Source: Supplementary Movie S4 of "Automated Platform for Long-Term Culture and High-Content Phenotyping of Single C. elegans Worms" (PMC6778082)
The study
The authors build a microfluidic chip that holds single wild-type (N2) C. elegans from embryo to adult in separate chambers, feed them E. coli containing different doses of tetramisole, an anthelmintic drug and cholinergic agonist, and measure growth and movement with automated video analysis.

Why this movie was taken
It shows recordings beside the output of the motility tracking code at 36 h of the experiment. Top row: control (0 mM); bottom row: 10 µM tetramisole. Left: brightfield view of one worm in its growth chamber (1280 µm wide, 10x objective); right: tracking of the same worm on black. The code fits a spline to the body; the text does not define the overlay colours (white shape, red line, green and blue arrows, yellow cross). The worms are unlabelled. The paper's videos were recorded for 10 s at 5 frames per second; this one is described as real-time, but no clock is printed. Scale bars 300 µm.

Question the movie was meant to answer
How does each worm move at this time point, with and without the drug, and how well does the tracking follow its body?

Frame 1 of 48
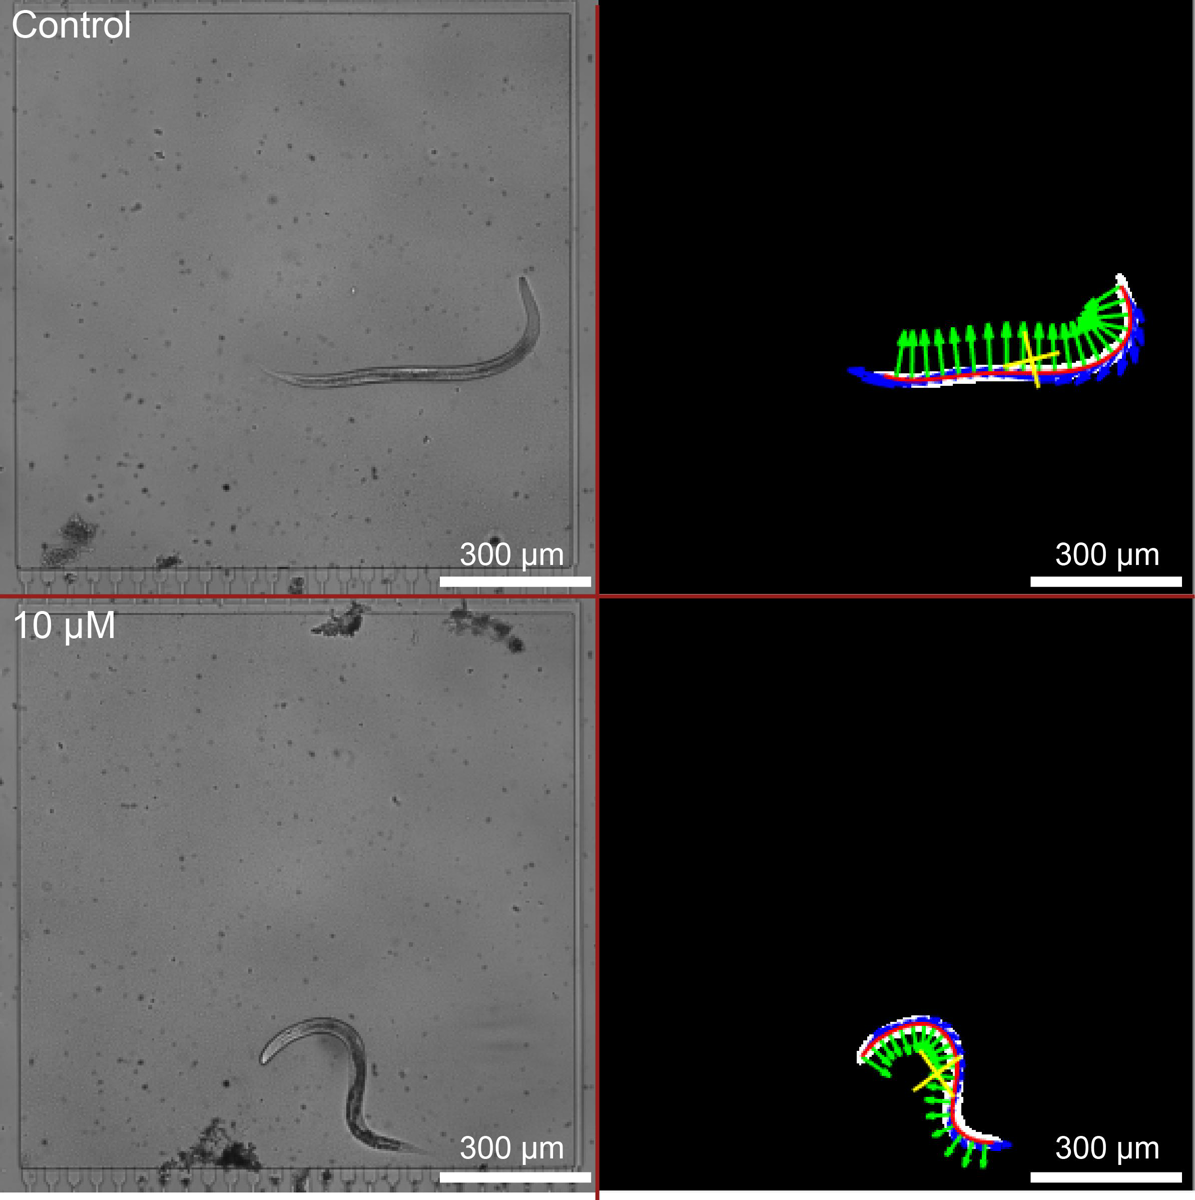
Each chamber holds one larva whose movement depends on 95 body-wall muscle cells in four longitudinal bands, working against a pressurised body and elastic cuticle. In C. elegans, cholinergic motor neurons contract muscle on one side while GABAergic neurons relax the opposite side. Proprioceptive feedback helps pass these bends along the body, and a head-to-tail wave drives the worm forward. Tetramisole acts directly on levamisole-sensitive acetylcholine receptors in this muscle. High doses cause sustained contraction and paralysis, so the test is whether 10 µM disturbs the alternation.

At this instant both worms hold bends, meaning muscle tone differs between their two sides. The control has a strong bend behind its blunter end, probably the head, while the rest of its body is nearly straight toward the finer, probable tail. The treated worm forms an S, with a deep anterior bend and an opposite one near the tail, so it is not locked in a uniform contraction. It is shorter, at least 520 µm (its faint tail tip is out of focus) against roughly 680 µm along the body, which could reflect slower growth, muscle shortening or individual variation. The fitted spline follows both bodies but leaves out about 50 µm of each tail and some 25 µm of the control's head. One posture cannot reveal wave speed or direction.

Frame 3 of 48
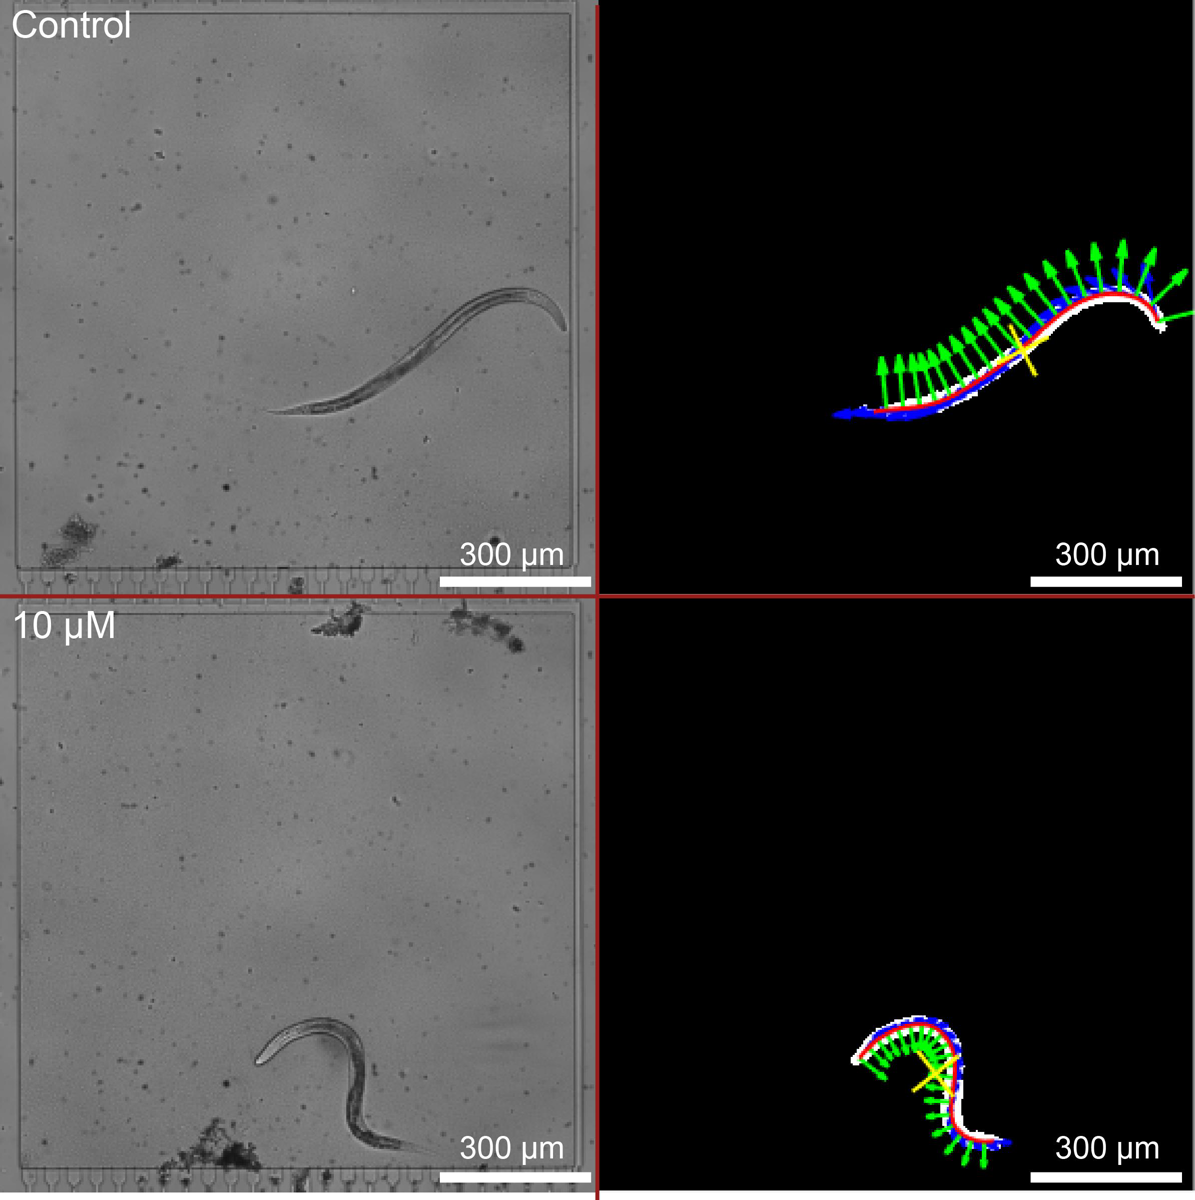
The control larva is passing bending waves from its blunter end to its tail, the pattern expected of forward swimming, which supports calling that end the head. The strong bend behind the head moves to mid-body and then fades toward the tail, while the anterior muscles switch sides and start an opposite bend. Motor neurons are therefore alternating contraction and relaxation, with proprioceptive coupling probably carrying each bend backward. The reversal takes about 0.4 s if these frames are 0.2 s apart, so a cycle lasts roughly 0.8 s, though such sparse sampling could miss faster beats.

The treated larva keeps its S posture from midbody to tail, and only its head tip swings slightly, by about 15 µm. Its head muscles can still move, so this is not complete paralysis. Tonic receptor activation by tetramisole may be holding muscle tone and blocking wave propagation, but a spontaneous pause or moult-related quiescence would look the same over so short an interval.

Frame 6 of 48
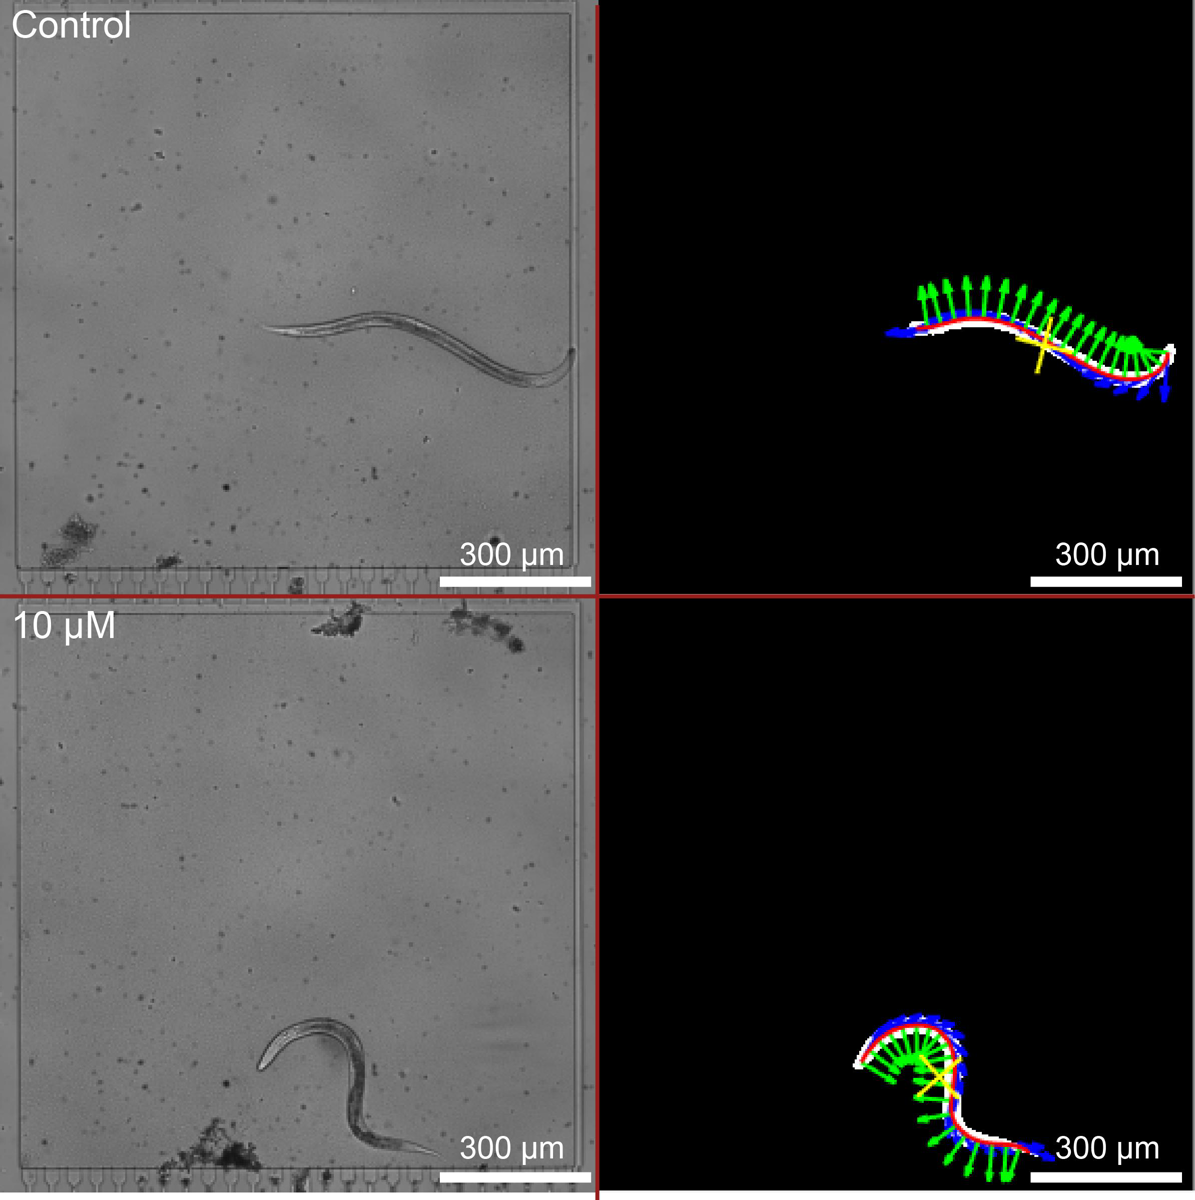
The control larva completes another half-cycle of swimming. The muscles behind its head deepen the new bend until the body folds into a hook, then that bend travels toward the tail while the anterior muscles switch sides. This takes about 0.6 s if frames are 0.2 s apart, so the cycle is nearer 1 s than the earlier 0.8 s estimate. Its head is again at the chamber wall and its tail sweeps mainly sideways, so the wall probably blocks forward progress despite a working wave. The spline here leaves out roughly 110 µm of the tail, although that tail is visible.

The treated larva keeps its deep anterior bend and its posterior counter-bend in place. Its head curls about 20 µm further inward and returns, so head muscle can still change length. The fine tail tip becomes sharper and easier to see, but the end of the dark intestine just in front of it stays put, so the tail has come into focus rather than straightened. No wave crosses the midbody. That fits partial suppression of alternation by tetramisole, though a pause or quiescence remains possible.

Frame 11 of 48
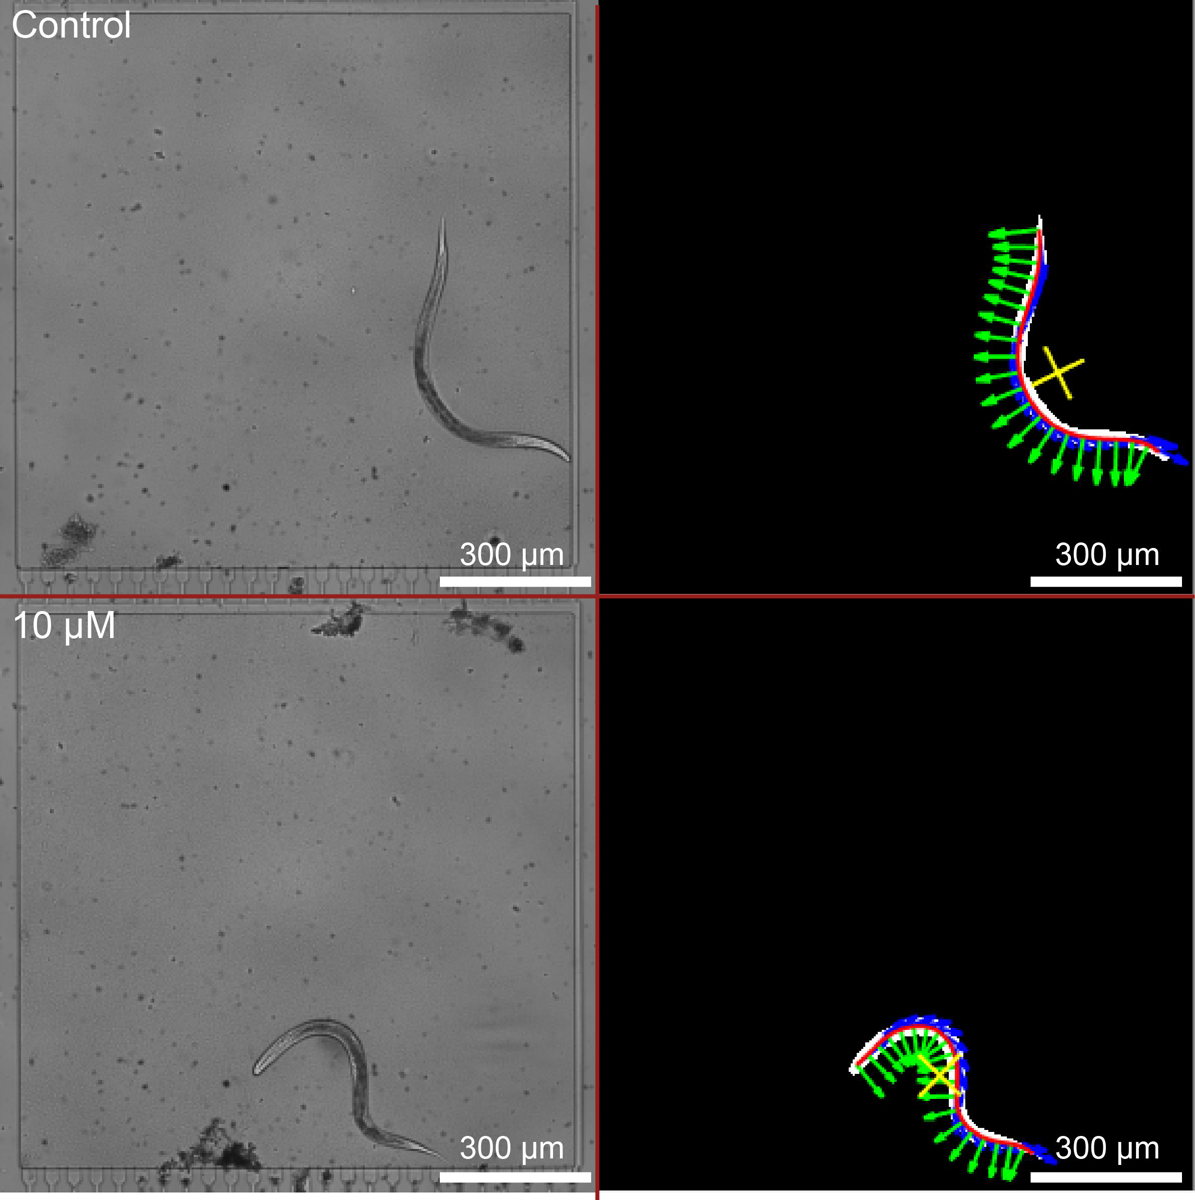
The control larva has sped up. Its main bend now switches sides in every successive sample while the tail sweeps widely, so a full cycle takes about 0.4 s if frames are 0.2 s apart, against 0.8–1 s in the opening second; in other work, swimming C. elegans beats about twice a second. Motor neurons must be alternating contraction and relaxation of opposing muscle bands almost as fast as this sampling can show. In this stretch head-to-tail travel cannot be read frame by frame, and unseen half-cycles are possible. The body reorients, but the head keeps returning to the wall, giving little net progress.

The treated larva eases its head curl by about 20 µm, holds still, then turns its head inward by a similar amount over the last two samples. Its S posture stays in place for nearly a second, about two control cycles. Sustained muscle tone from tetramisole could explain this, but quiescence remains possible.

The spline misses about 80 µm of the control's head in one sample, and its direction arrows then switch from the tail end to the head end, probably a head–tail assignment error.

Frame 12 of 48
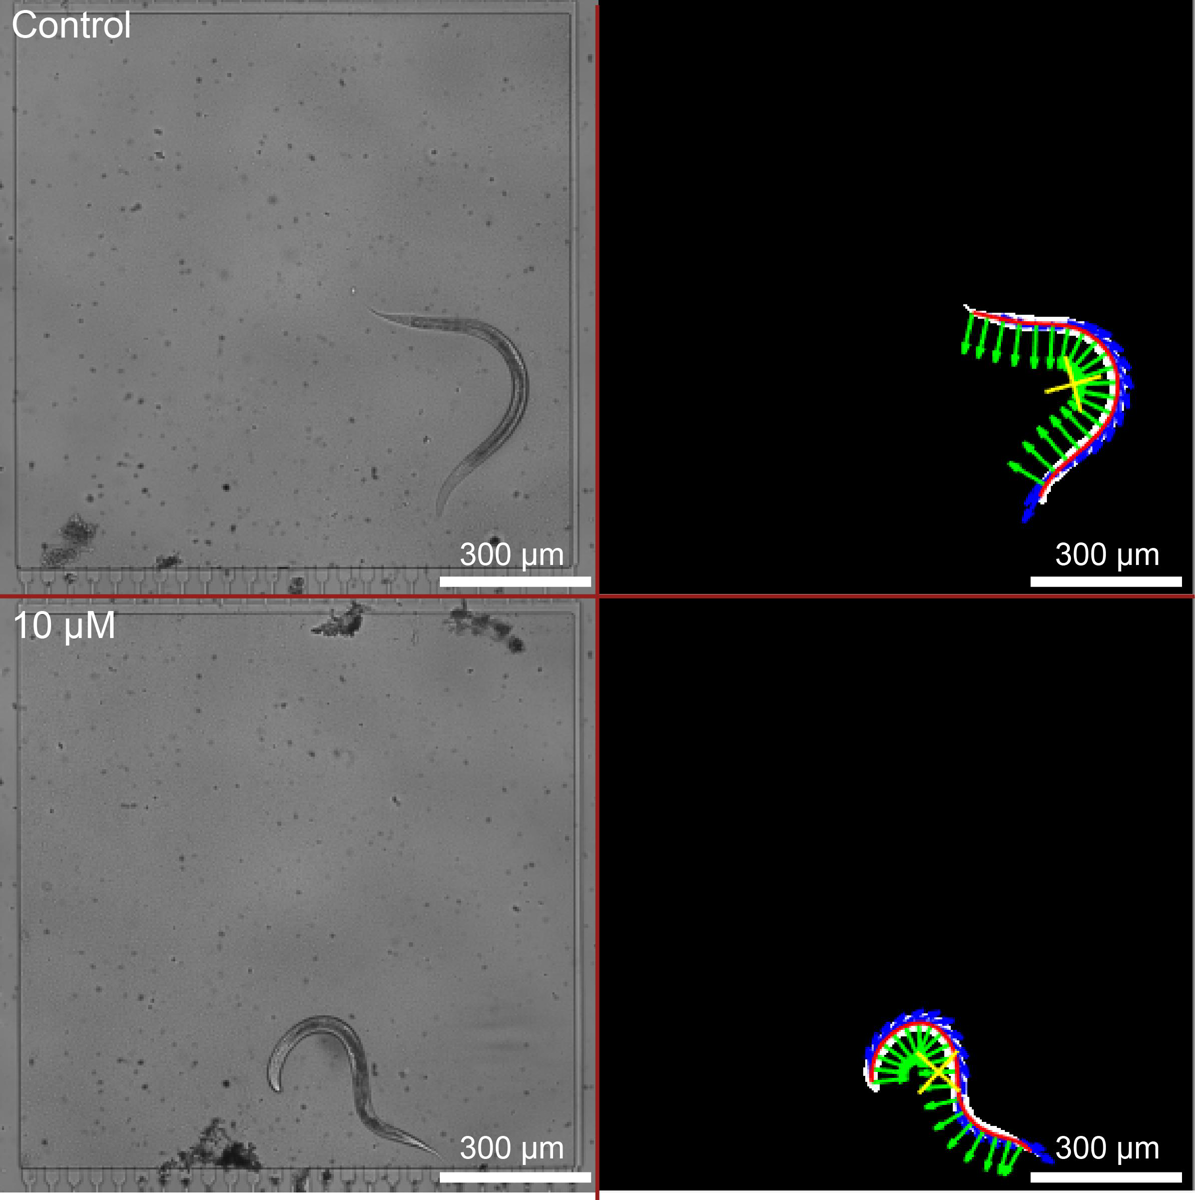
The control larva switches its main bend to the opposite side again, so the muscle band that was stretched is now the contracted one and the swimming rhythm continues at about one half-cycle per frame. Its body becomes a single broad C, and its head leaves the wall, swinging nearly 300 µm while the finer tail sweeps the other way. Freed from the wall, these bends could now yield forward progress, but one frame cannot separate progress from turning.

The treated larva tightens its anterior hook, with its head curling inward by roughly 65 µm, the clearest movement for several frames. Muscles on the already contracted side had shortening left, so tetramisole has not locked them at full contraction. The change reaches beyond the head: the arch and the posterior counter-bend each shift some 10–15 µm tailward along the body, the counter-bend weakens and the trunk leans over. Head motor circuits can act partly on their own in C. elegans, so this could be a head movement that tugs the trunk, but it could also be the start of a slow head-to-tail wave.

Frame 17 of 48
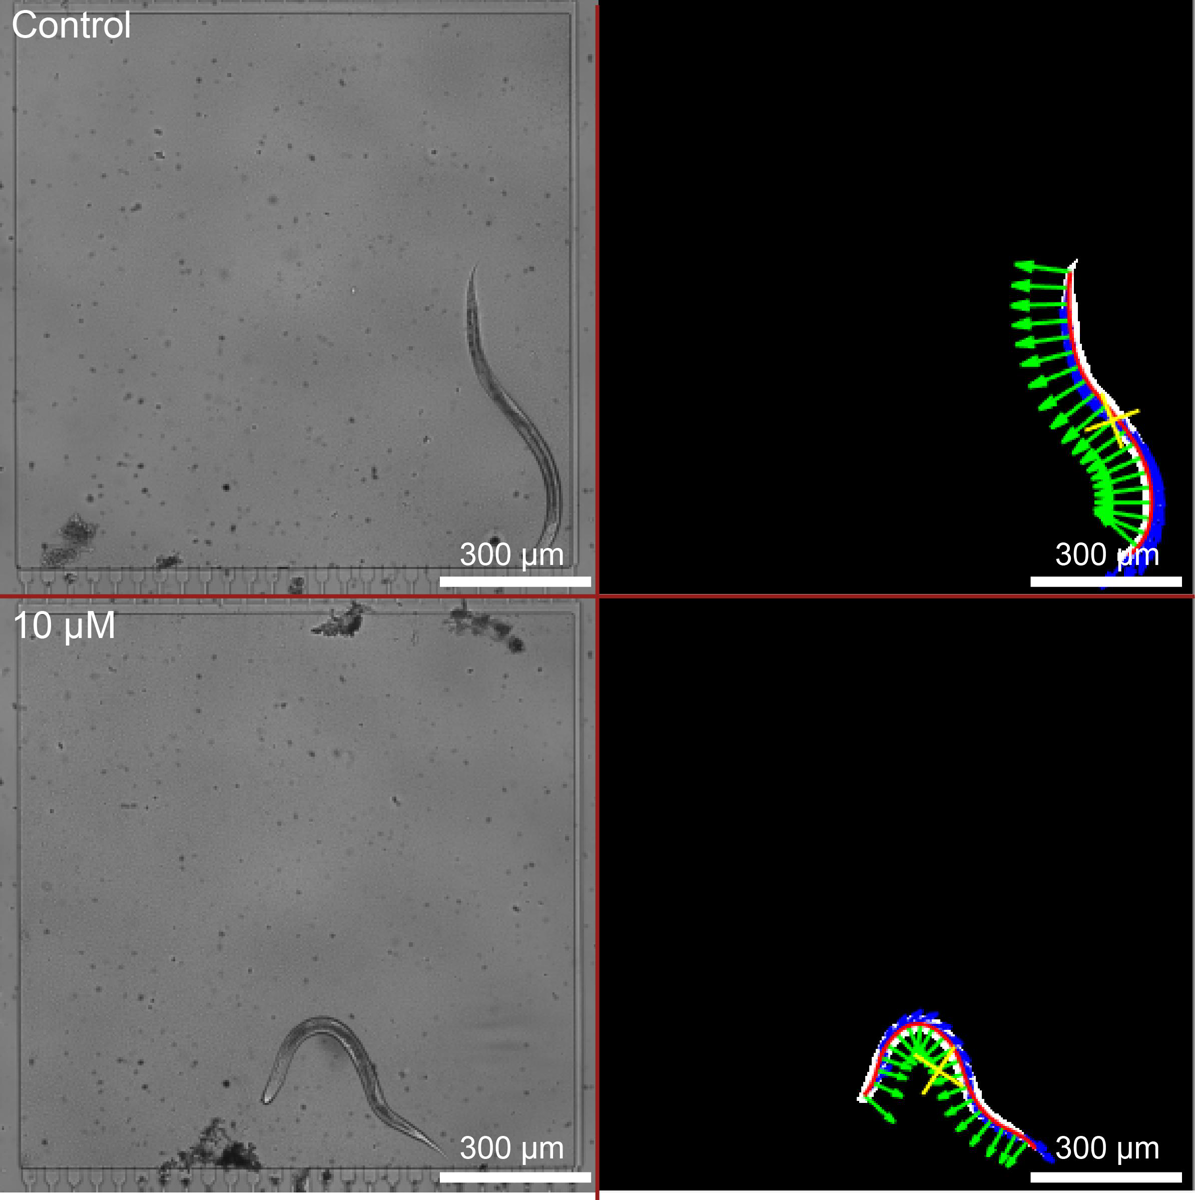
The control larva keeps swimming, with the main bend reversing at nearly every sampled step. Its bends shift from one broad C to a shallower S, and at matching phases they sit progressively nearer the tail. If the wave runs head to tail, each cycle is probably slightly shorter than the 0.4 s I estimated, so alternate frames catch it slightly later. The head is back at the chamber wall, so the weaker bending may reflect mechanical load fed back through proprioception, and the body makes little net progress.

The treated larva first curls its head another 30 µm inward, then uncurls it over about 0.6 s. The head straightens and begins a faint opposite bend, so the front edge of the arch now lies about 65 µm behind the head tip. The rear edge of the arch has moved some 15–20 µm tailward and the posterior counter-bend is fading. Contracted muscle near the head is lengthening, so tetramisole is not causing fixed contracture. Bends shifting tailward at both ends of the arch favour a slow head-to-tail wave, although relaxation passively pulled by the elastic cuticle would look similar so far.

